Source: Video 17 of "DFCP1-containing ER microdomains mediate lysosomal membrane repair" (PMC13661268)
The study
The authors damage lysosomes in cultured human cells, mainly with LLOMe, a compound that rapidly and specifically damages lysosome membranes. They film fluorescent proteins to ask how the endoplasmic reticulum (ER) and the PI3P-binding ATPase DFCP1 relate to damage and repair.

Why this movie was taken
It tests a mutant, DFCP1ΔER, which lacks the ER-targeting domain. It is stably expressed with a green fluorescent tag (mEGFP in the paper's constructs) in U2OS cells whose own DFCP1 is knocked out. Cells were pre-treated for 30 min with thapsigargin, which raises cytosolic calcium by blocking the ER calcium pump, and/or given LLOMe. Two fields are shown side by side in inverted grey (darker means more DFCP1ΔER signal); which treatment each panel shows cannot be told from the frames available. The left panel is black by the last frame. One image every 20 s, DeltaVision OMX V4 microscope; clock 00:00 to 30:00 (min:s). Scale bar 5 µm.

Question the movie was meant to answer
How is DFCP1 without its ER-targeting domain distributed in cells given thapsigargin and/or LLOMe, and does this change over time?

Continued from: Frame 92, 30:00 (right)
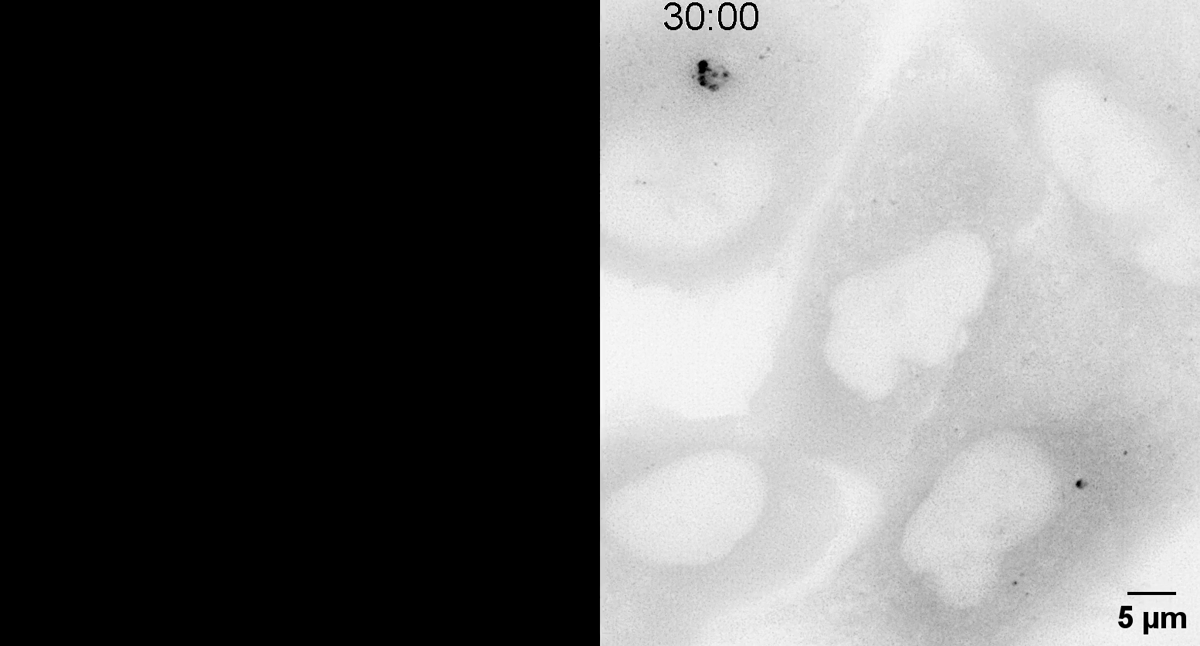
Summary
DFCP1 normally combines ER anchoring with PI3P binding through its FYVE domains. Cells here make only DFCP1ΔER, which has no ER anchor, so it should reach membranes mainly through PI3P. At 00:00 it is soluble, fills the cytoplasm without an ER pattern and is largely kept out of nuclei. One left-hand cell has about a dozen puncta, which dwindle to a few faint specks and never multiply; bleaching and focus explain part of the decline.

A label card places LLOMe addition to the right-hand cells between 03:00 and 03:20. Between 03:40 and 04:00 those cells abruptly pull apart, and by 07:00 they have spread back over about half the bare space, with further covering by 11:00. One solitary punctum appears in the same 20 s and lasts to 30:00. In another cell, a punctum appears at 14:20 on the rim of a pale body and spreads into a patch of about 6 µm² by 18:40 and 15 µm² by 27:00, with dense puncta around a softer centre. The cells retract again from 16:40, most strongly from 19:00 to 20:20. Faint specks become slightly commoner, but most of the protein stays cytosolic throughout. The few sites could be PI3P-bearing membranes or aggregates.

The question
The movie answers this partly. Without its ER-targeting domain, DFCP1 is mainly diffuse in the cytosol and shows neither ER pattern nor widespread puncta, as at 00:00, 07:00 and 30:00. The distribution does change, but locally: in the right-hand field a solitary punctum (from 04:00) and one growing patch (from 14:20) appear after LLOMe.

The panels do not state which cells received thapsigargin. By analogy with the companion movie of full-length DFCP1, laid out the same way, the left field is probably thapsigargin alone and the right thapsigargin then LLOMe. In that companion, both fields carry well over a hundred puncta from 00:00, whereas here the counts are about a dozen and almost none. In another companion, DFCP1ΔER given LLOMe without thapsigargin gains roughly 50 faint puncta per field by about 18 min and loses most by 30:00, so the mutant can reach some membranes. Together these support the ER anchor as important for broad recruitment. Single fields, different expression levels and the absence of PI3P or lysosome markers leave the nature of the sites open.

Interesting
1. The patch starts on the rim of a pale body 4.5 µm across, which shrinks and greys as the patch spreads and is lost from view by 20:00. It could be a ruptured micronucleus or damaged vacuole drawing PI3P-bearing membranes. The co-location is clear, but the identity is a guess. Test with DNA, LAMP1, cGAS and PI3P markers, and a VPS34 inhibitor.

2. The solitary punctum appears already dense in the same 20 s as the cells' sudden contraction, enlarges over several minutes and stays nearly fixed, whereas the patch's puncta rearrange. These may be different structures, perhaps an aggregate and a group of vesicles, and the contraction may have carried the punctum into focus. Confidence is moderate. Photobleaching recovery, a FYVE-dead mutant, z-stacks and a vehicle-only addition would separate them.

3. One right-hand nucleus changes shape: a rounded lobe nearly separate at 07:00 is broadly continuous with it by 30:00. The nuclear envelope may be remodelling under altered cell tension, although rotation or focus could mimic this. Confidence is low to moderate. Three-dimensional imaging with lamin and DNA markers, with and without each drug, would test it.

